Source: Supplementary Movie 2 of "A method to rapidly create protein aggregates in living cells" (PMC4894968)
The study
The authors engineer a protein whose folding is controlled by a small cell-permeable ligand, Shield-1 (S1), as a tool to study how cells handle misfolded protein. The construct, called AgDD, is a short nuclear export sequence, a destabilizing domain derived from human FKBP12 (L106P), and superfolder GFP. S1 binds and stabilizes the domain.

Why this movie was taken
It is part of the basic description of the tool. HEK293 cells stably expressing AgDD, sorted for high expression, were filmed by epifluorescence time-lapse at 37 °C and 5% CO2. S1 was withdrawn at 0 h; in the methods this is done by adding purified FKBP(F36V) protein to the medium to take up the ligand. Companion movies show S1 kept throughout, and S1 withdrawn then given back. Single greyscale panel, understood to be the GFP signal, so brightness reports the AgDD fusion protein. Printed clock from 0 h to 14.5 h, about 0.5 h per frame (inferred from 31 frames). No scale bar in the frames shown.

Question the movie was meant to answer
How do the amount and distribution of the GFP signal in the cells behave over the hours after S1 is withdrawn?

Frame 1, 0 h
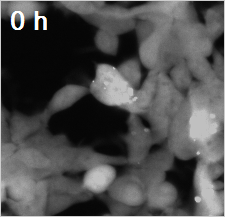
These HEK293 cells constantly make AgDD, a fusion whose FKBP12-derived domain carries L106P, a mutation that leaves it unstable unless Shield-1 occupies its binding pocket. Superfolder GFP folds robustly on its own, so it should keep reporting where the protein is even when its partner domain unfolds; the export sequence should favour the cytoplasm. Adding FKBP(F36V) to the medium captures free Shield-1, which should then leave the cells and strip the domain of its support. The cells' quality control must deal with the unfolded domain: destabilizing domains are classically ubiquitinated and degraded by proteasomes, which would dim the cells, but at high expression exposed hydrophobic surfaces could instead drive aggregation, gathering the GFP into foci.

At 0 h most AgDD is still soluble, as the smooth GFP signal filling most cells shows, consistent with ligand-supported folding. Nuclei are not clearly dark, perhaps because out-of-focus cytoplasm overlies them or because export is incomplete. Cells differ in brightness, reflecting expression level and also thickness, especially in rounded cells. A few cells, notably the very bright ones, already hold puncta; these probably are AgDD that aggregated despite Shield-1, or material in stressed or dying cells, and must be separated from any foci that appear later.

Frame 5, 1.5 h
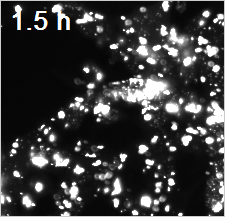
Losing Shield-1 has driven the existing AgDD pool out of solution. By about 0.1 h fine puncta stud nearly every cell over a remaining diffuse haze, and by 0.5 h most of that haze, roughly three fifths, is gone. This is too fast for newly made protein to explain, so ligand loss and domain unfolding probably take only minutes, and at this concentration the exposed domains find one another before proteasomes can clear them. Mean cell brightness hardly changes from 0 to 0.1 h, so the first step rearranges AgDD with little visible loss. The GFP moiety stays folded, since the aggregates fluoresce.

From 0.5 to 1.5 h the slower phase is coarsening: many small puncta give way to fewer, larger, often irregular clumps with dark cytoplasm between. Small aggregates probably collide and stick, perhaps helped by microtubule transport, though exchange of monomers could contribute. Foci remain scattered, with no general gathering into one aggresome-like body per cell. Foci that saturate the image hide how much AgDD they hold, so a later fall in the total cannot be judged.

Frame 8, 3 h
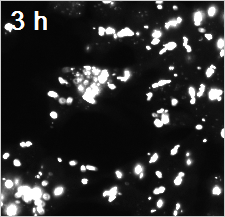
The cells are now consolidating aggregates they already hold. Between 1.5 and 3 h the fine puncta largely disappear from the cytoplasm, steadily rather than in a burst, leaving fewer, well-separated large clumps. Small aggregates have probably been captured by larger ones. Individual foci cannot be followed across half-hour gaps, so some loss by degradation, or foci drifting out of focus (the faint rings), remains possible.

Many clumps are lobed or chain-like and have not relaxed into spheres, which suggests that aggregates stick together as solids rather than fuse like liquid droplets. One cell packed with granules lags behind: its fine grains become coarser but stay crowded. It is probably the very bright, already punctate cell of 0 h, which can be followed along the edge of the gap until about 2 h, so a higher AgDD load is a likely reason; its jump in position by 3 h leaves the identity uncertain, and rounding up could add to the crowding.

The remaining diffuse haze fades further, although the cells presumably still make AgDD, so new protein is probably degraded or added to existing clumps. Clumps shift together as cells move, and still do not generally converge on one site per cell.

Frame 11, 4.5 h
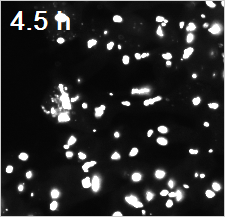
Coarsening is slowing, and the cells now mostly carry stable aggregates around rather than building new ones. Few fine grains remain to be captured, and many AgDD clumps look more compact and rounded at 4.5 h. That could mean slow compaction or rearrangement, so it softens the earlier argument for solid aggregates. Still, an elongated, knobbly clump appears to persist throughout, which favours material too stiff to relax quickly like a liquid droplet.

The lagging granular cell catches up only partly: its crowded grains give way to irregular bright masses with small fragments beside them. The densely loaded cell group near the field's edge disperses or leaves by 4 h, so its loss from view is not evidence of clearance.

Aggregates appear progressively in a region that was empty at 3 h. Migrating or spreading cells carry them in: the cells' very faint haze now reaches across much of a gap that was dark at 3 h. Diffuse AgDD does not visibly recover beyond that weak haze, and saturated clumps hide any gradual degradation.

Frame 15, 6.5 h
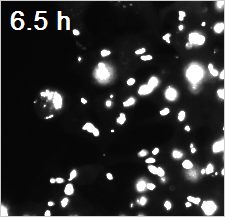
The cells have entered a slow phase in which they reposition aggregates more than they form new ones. Compact clumps persist through 6.5 h, with no general return of diffuse AgDD and no clear clearance. Those in focus also tend to cover slightly more area, so slow capture, merging or addition of new AgDD probably continues. Clumps thin out in the lower left as cells and their cargo shift, so local loss is not degradation.

The lagging granular cell is the exception: its fine grains dwindle and its material gathers into an arc of large masses along one side of a rounded, mostly dark interior, probably by continued capture of grains. A sizeable clump beside it separates at about 5.5 h and probably belonged to a neighbour.

Several clumps become large and haloed, mainly between 6 and 6.5 h. Those cells are probably rounding up, stacking aggregates above the focal plane, for division or from stress; out-of-focus light makes this poor evidence for sudden growth or re-solubilized AgDD. A smooth, faint disc with clumps at its edge at 5–5.5 h is probably a rounded cell body or a nucleus. Most cells keep a weaker haze of this kind, either a little diffuse AgDD or autofluorescence.

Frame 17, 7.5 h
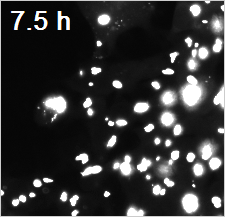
The cells continue to hold AgDD mainly as compact aggregates, with no general dissolution or clearance. The lagging granular cell has gathered most of its arc into one bright, lobed mass at one side by 7 h, and a few fragments remain in its dim interior at 7.5 h. Late capture or transport probably brought these masses together, though overlap in projection could exaggerate the fusion.

A cell at the top, whose large clump lay beyond the field's edge at 6.5 h, moves back into view by 7.5 h. It is probably the punctate cell seen there earlier, and it carries a large clump, fine puncta and a faint haze that reveals its spread outline. Small aggregates can therefore persist beside a large one, or keep forming from new AgDD. The haze could be residual soluble AgDD or autofluorescence.

The upper-left haloed clump gives way to compact, sharper ones by 7 h, supporting a reversible shape or focus change over sudden growth. In mid-field, a two-lobed mass at 7 h appears to become two separate round masses by 7.5 h; division could have partitioned it, but overlapping cells moving apart fit equally well.

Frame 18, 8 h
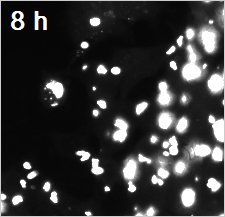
The cells keep their AgDD aggregated while cell movement and shape changes rearrange the clumps, and nothing at 8 h suggests general clearance or a return to solution. The granular cell now comes into sharper view: its main mass is a crescent along one side, with several separate fragments still in the dim interior. Gathering is therefore strongly one-sided but incomplete, and blur at 7–7.5 h probably made it look more merged than it was.

In mid-field, neighbouring clumps give way to a large, haloed, two-lobed mass. A rounding cell could press its aggregates together, but cells overlapping is equally possible, and the lobes have not blended. The two round masses noted earlier remain apart.

In the top cell, the large clump persists while haze and puncta become less conspicuous. Capture or degradation could explain this, but so could movement out of focus, so it gives no support for continuing build-up of new puncta.

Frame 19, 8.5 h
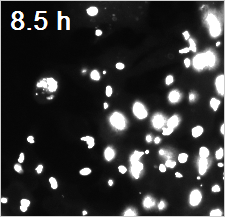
The cells are still moving and reshaping an AgDD load that stays aggregated: nothing dissolves or clears generally by 8.5 h. In mid-field, a smooth, haloed oval now lies where the two-lobed mass was. If it is the same body, the aggregate may have compacted slowly, but a rounding cell lifting it out of focus, with saturation hiding the cleft, would look the same, so this is weak evidence for liquid-like fusion. Elsewhere, irregular joined clumps and angular pieces persist, favouring stiff material that sticks together without blending.

The granular cell still has not finished gathering its aggregates. A compact mass at one side adjoins a lumpy group, with fragments across the dim interior; rotation or a focus change could account for the altered crescent.

The top cell retains faint haze and a few small puncta beside its large clump, so their earlier fading was probably not full capture or degradation.

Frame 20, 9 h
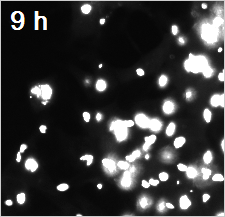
The cells' movements continue to rearrange AgDD aggregates that neither dissolve nor clear generally by 9 h. In mid-field, neighbouring clumps shift too far in half an hour, and are too alike, to show which ones travel together in the same cell. The elongated mass nearby gives way to several pieces; overlapping cells moving apart probably explains this better than aggregates breaking up.

The smooth oval's likely successor is irregular with a side arm. Unless another clump has joined it, the earlier smoothness came from blur or saturation, which weakens the case for compaction. A bent clump to its left keeps its hook while moving, supporting stiff material.

In the granular cell, fewer fragments remain and the lower ones lie closer to the main mass, so gathering may be resuming, though focus could contribute.

A faint disc with a brighter centre lies among the clumps, where a hazy patch has come and gone since 7.5 h. An out-of-focus aggregate is likelier than re-solubilized AgDD, but a rounded cell containing some diffuse protein is possible.

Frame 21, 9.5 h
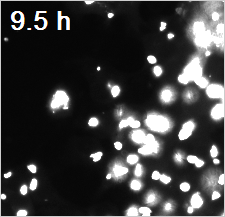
The granular cell has probably drawn its AgDD load together further: as it shifts toward mid-field, its separate masses give way to one broad, lobed mass with only small fragments at the rim. Rotation could also stack the pieces, but this continues the slow gathering suspected at 9 h.

Elsewhere aggregates are pushed together without clearly blending. Two neighbouring ovals probably become one elongated clump with a slight waist, as if stuck end to end. The touching pair in mid-field gives way to a haloed oval; an earlier oval like it turned irregular again, so rounding or saturation explains it as well as fusion. The bent clump, if the same one, is about as large and still notched as it moves on, which again favours stiff material.

On the right, a compact haloed focus becomes a faint, streaky disc in place. This favours defocused aggregates over re-solubilized AgDD as the source of such discs. Haze grows in the upper-right cluster, probably from thick, crowded cells. General clearance remains absent.

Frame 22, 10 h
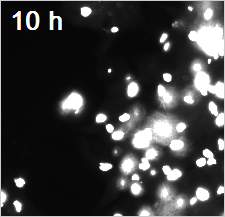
The cells keep their AgDD aggregated while crowding and movement rearrange it. In mid-field, the three-lobed chain gives way to separate ovals, and the waisted clump to its right probably resolves into two bodies. If so, the end-to-end sticking inferred at 9.5 h was more likely temporary contact or overlap between cells than lasting fusion.

The right-hand focus that faded into a streaky disc at 9.5 h is again a compact clump, so its material had left focus rather than dissolved. The neighbouring large oval now shows a broad, streaky halo around a bright centre. That cell has probably rounded up or been pushed above its neighbours, though some diffuse AgDD cannot be excluded.

The granular cell shifts further toward mid-field with its load still one lobed mass and few rim fragments, supporting lasting consolidation. A clump above mid-field travels with its small satellite, as expected for cargo in one cell, so nearby aggregates need not merge. General clearance remains absent.

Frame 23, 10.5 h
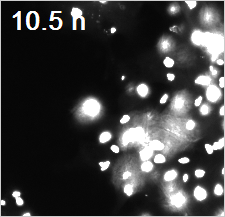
Cells are probably piling up in mid-field, lifting AgDD aggregates out of focus rather than dissolving them. The bright-centred halo of 10 h gives way to a wide, streaky haze crossed by fine lines. Soluble AgDD should fill a cell more smoothly; light from a raised aggregate, bent by the cells and borders in its path, fits better. Some re-solubilized protein cannot be excluded, but compact clumps persist beside the haze and nothing clears generally.

The granular cell, the clump above mid-field and a small isolated focus all shift toward this crowd, so cells are probably closing in on it. That clump's likely satellite stays separate but blurs, again suggesting a change in height.

The granular cell's load is now a smooth, round mass set off-centre in a dim halo, with no distinct rim fragments. Final compaction is possible, but blur and saturation could hide lobes, as before. Fine puncta in the top cell show that capture there is still incomplete.

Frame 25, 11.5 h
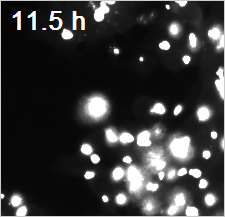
The cells spread their piled-up AgDD load back into focus, which supports the view that the mid-field haze came from raised aggregates. The haze is still broad and streaked at 11 h, but by 11.5 h it shrinks to a small patch, while a bright-centred part of it gives way to a large, lobed mass with a halo. Rapid re-aggregation of soluble AgDD is possible but less likely.

The crowded mass at the upper right likewise resolves into separate clumps, some at or leaving the field edge, so it was probably several overlapping cells.

The clump above mid-field loses its visible satellite and gains a pointed side by 11.5 h; capture or overlap could explain this. A faint disc beside it may be residual diffuse AgDD or autofluorescence. The granular cell keeps its round mass. The isolated small focus now moves away from the crowd, so the cells are not generally closing in as suggested at 10.5 h. General clearance remains absent.

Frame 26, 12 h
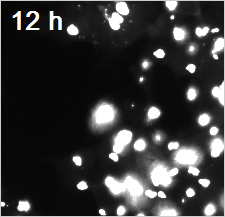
The cells bring more of their raised AgDD load back into focus, while neighbouring aggregates are pressed together. The last streaked haze in mid-field gives way by 12 h to a large, lobed, haloed mass, with only faint, line-crossed haze beside it. This again fits out-of-focus aggregates better than soluble AgDD, though clumps crowding in could contribute to the mass.

Two neighbouring bodies below now touch in a broad, notched mass, and the two left-hand clumps of the row above probably become one elongated body. Because similar contacts came apart earlier, and saturation hides boundaries, neither shows fusion. The granular cell keeps its mass, still without distinct fragments.

At the top, two adjoining masses beside a short string of puncta lie in the spread haze. They moved in from the field's edge at about 11 h and are not the large clump followed earlier, which stays separate at the side of the same haze. One large cell may hold both, or two cells overlap. Small aggregates there still escape full capture, or new ones form, 12 h after withdrawal. General clearance remains absent.

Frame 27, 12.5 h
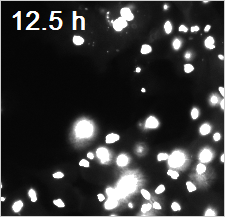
The cells keep moving past one another, and several apparent mergers come apart, so most of these contacts are probably temporary touching or overlap rather than fusion. The elongated body noted at 12 h gives way to well-separated clumps, a two-lobed mass at the right becomes two bodies, and a joined pair at the upper right probably separates too. Lower-field aggregates shift together while those in the top cell move differently, as expected for cargo in migrating cells.

Below, crowding instead gathers the large haloed masses into one elongated patch whose internal boundaries are saturated, so fusion cannot be judged. A new streaked haze at the right is probably another raised aggregate.

The clump above mid-field again has a faint neighbour, so its satellite was probably out of focus at 11.5 h rather than captured. The granular cell's mass and the top cell's string of puncta persist; general clearance or re-solubilization remains absent.

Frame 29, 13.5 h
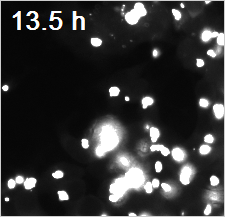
The cells still hold AgDD as aggregates while they move and change height, with no general clearance or return to solution by 13.5 h. The granular cell's smooth mass gains a lower lobe at 13 h, then becomes an elongated, irregular mass inside a wide, finely lined halo as it shifts toward mid-field. The cell has probably rounded up or been lifted, and its load may never have been a compact sphere, which weakens the compaction suggested at 10.5 h; a neighbour's clump sliding beneath could also supply the lobe.

To its right, two bodies touch at 13 h and form an arched chain by 13.5 h, joined end to end without rounding; earlier contacts like this came apart. The faint disc briefly shows a sharper centre, then loses it, again fitting a defocused aggregate.

At the top, paired masses and puncta travel together as shared cargo. The clump followed above mid-field can no longer be identified with confidence; the clump and small focus now seen there are probably another pair, lying within one faintly outlined cell. In the lower left, faint haze outlines cell bodies, and single compact clumps lie beside smooth ovals that are probably nuclei, an arrangement reminiscent of aggresomes.

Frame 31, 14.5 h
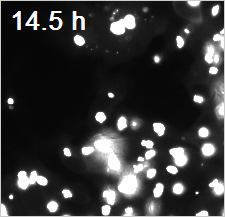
The cells end the movie with AgDD still in large aggregates, moved and regrouped but neither generally cleared nor returned to solution. The granular cell's lower lobe becomes a rod at 14 h and a nearly separate oval by 14.5 h, so it was probably a neighbour's clump; the main load stays hazy and finely lined, as expected if raised.

Other contacts also come apart: the crowded lower patch resolves into several bodies, and the arched chain probably does too. At the top, however, the paired masses, adjoining since 12 h, have turned together by roughly 35° yet keep a waist, favouring stiff material that sticks without blending. Puncta still escape capture there.

Above mid-field a clump and a small focus draw apart, but at 14 h a faint outline still encloses both, so aggregates can separate inside one cell. Several lower-left cells still hold a compact clump beside a smooth, probably nuclear oval.

Ligand loss thus redistributes AgDD within minutes and coarsens it over hours. Compact clumps in focus now cover about 60% more area than at 3.5–5 h, so slow growth has continued; saturation leaves the total amount of AgDD unresolved.

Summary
HEK293 cells keep AgDD soluble while Shield-1 supports its destabilizing domain. At 0 h, GFP fills most cells smoothly, with puncta in a few. After ligand withdrawal, fine puncta appear throughout the cells by about 0.1 h while mean cell brightness hardly changes, and most diffuse signal is gone by 0.5 h. Existing protein therefore leaves solution rapidly, probably because unfolded domains associate faster than proteasomes clear them, while GFP stays folded.

From 0.5 to about 4.5 h, fine puncta give way to fewer, larger clumps, probably through collision and capture. One granular cell, probably the brightest cell at 0 h, lags and gathers its load on one side over several more hours. From 6.5 to 14.5 h, cells mainly move and regroup their aggregates, while compact clumps slowly enlarge, to about 60% more area at the end than at 3.5–5 h. Many apparent mergers come apart, and several hazes resolve into clumps, so overlap and height changes explain much of this later activity. No general clearance or return to solution occurs. A very weak haze outlines many cells. Late in the movie several of these hold a single clump beside a smooth, probably nuclear oval, which is reminiscent of aggresomes; without nuclear or centrosome markers this stays a suggestion.

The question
The movie answers the question partly. For distribution the answer is clear: AgDD changes from mainly diffuse at 0 h to puncta by 0.1 h, mostly loses its diffuse pool by 0.5 h, coarsens through about 4.5 h, and remains in large aggregates at 6.5, 9, 11.5 and 14.5 h. The companion movies support ligand loss as the cause: with Shield-1 kept, GFP stays diffuse for 14.5 h; in a one-minute series, puncta rise within 1–3 min of withdrawal; and when Shield-1 is returned after 1 h, the diffuse signal recovers strongly over the following hours, a recovery absent here.

For amount, the movie shows only that substantial fluorescent AgDD persists to the end. Saturated clumps, focus shifts and cell movement prevent measurement of total signal, so partial degradation could be balanced or hidden. In other work, flow cytometry of HEK293T cells found agDD-GFP fluorescence at 4 h comparable to cells kept in ligand, and about tenfold lower on average at 24 h with a persistently bright population; high-expressing HeLa cells lost little by 4 h (PMC11648907).

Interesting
First, small puncta and haze persist beside large aggregates at the top of the field (11.5 and 14.5 h). Capture may be incomplete, or new AgDD may keep aggregating, which could also feed the slow growth of clumps. The coexistence is clear; the cause is uncertain. Cycloheximide and a photoconvertible tag would separate old from new protein.

Second, the paired masses at the top turn together by roughly 35° from 12 to 14.5 h but keep a waist, and a bent clump keeps its notch while moving from 8.5 to 9.5 h. The aggregates may be stiff and adhesive rather than liquid; in HEK293 cells, agDD aggregates look amorphous by electron tomography (PMC11648907). Confidence is moderate because saturation hides their interior. Unsaturated confocal imaging and photobleaching recovery would test this.

Third, the granular cell consolidates late and on one side (6.5 and 9 h). A higher load is the likeliest reason, if it is the brightest cell of 0 h, but slower transport or stress remain possible; one-sided gathering could reflect aggresome-like transport. Late consolidation is fairly clear, but the cause is a guess, and blur obscures its final shape. Tracking it with membrane, centrosome and viability markers, with and without nocodazole, would help, as would comparing cells sorted by initial GFP.

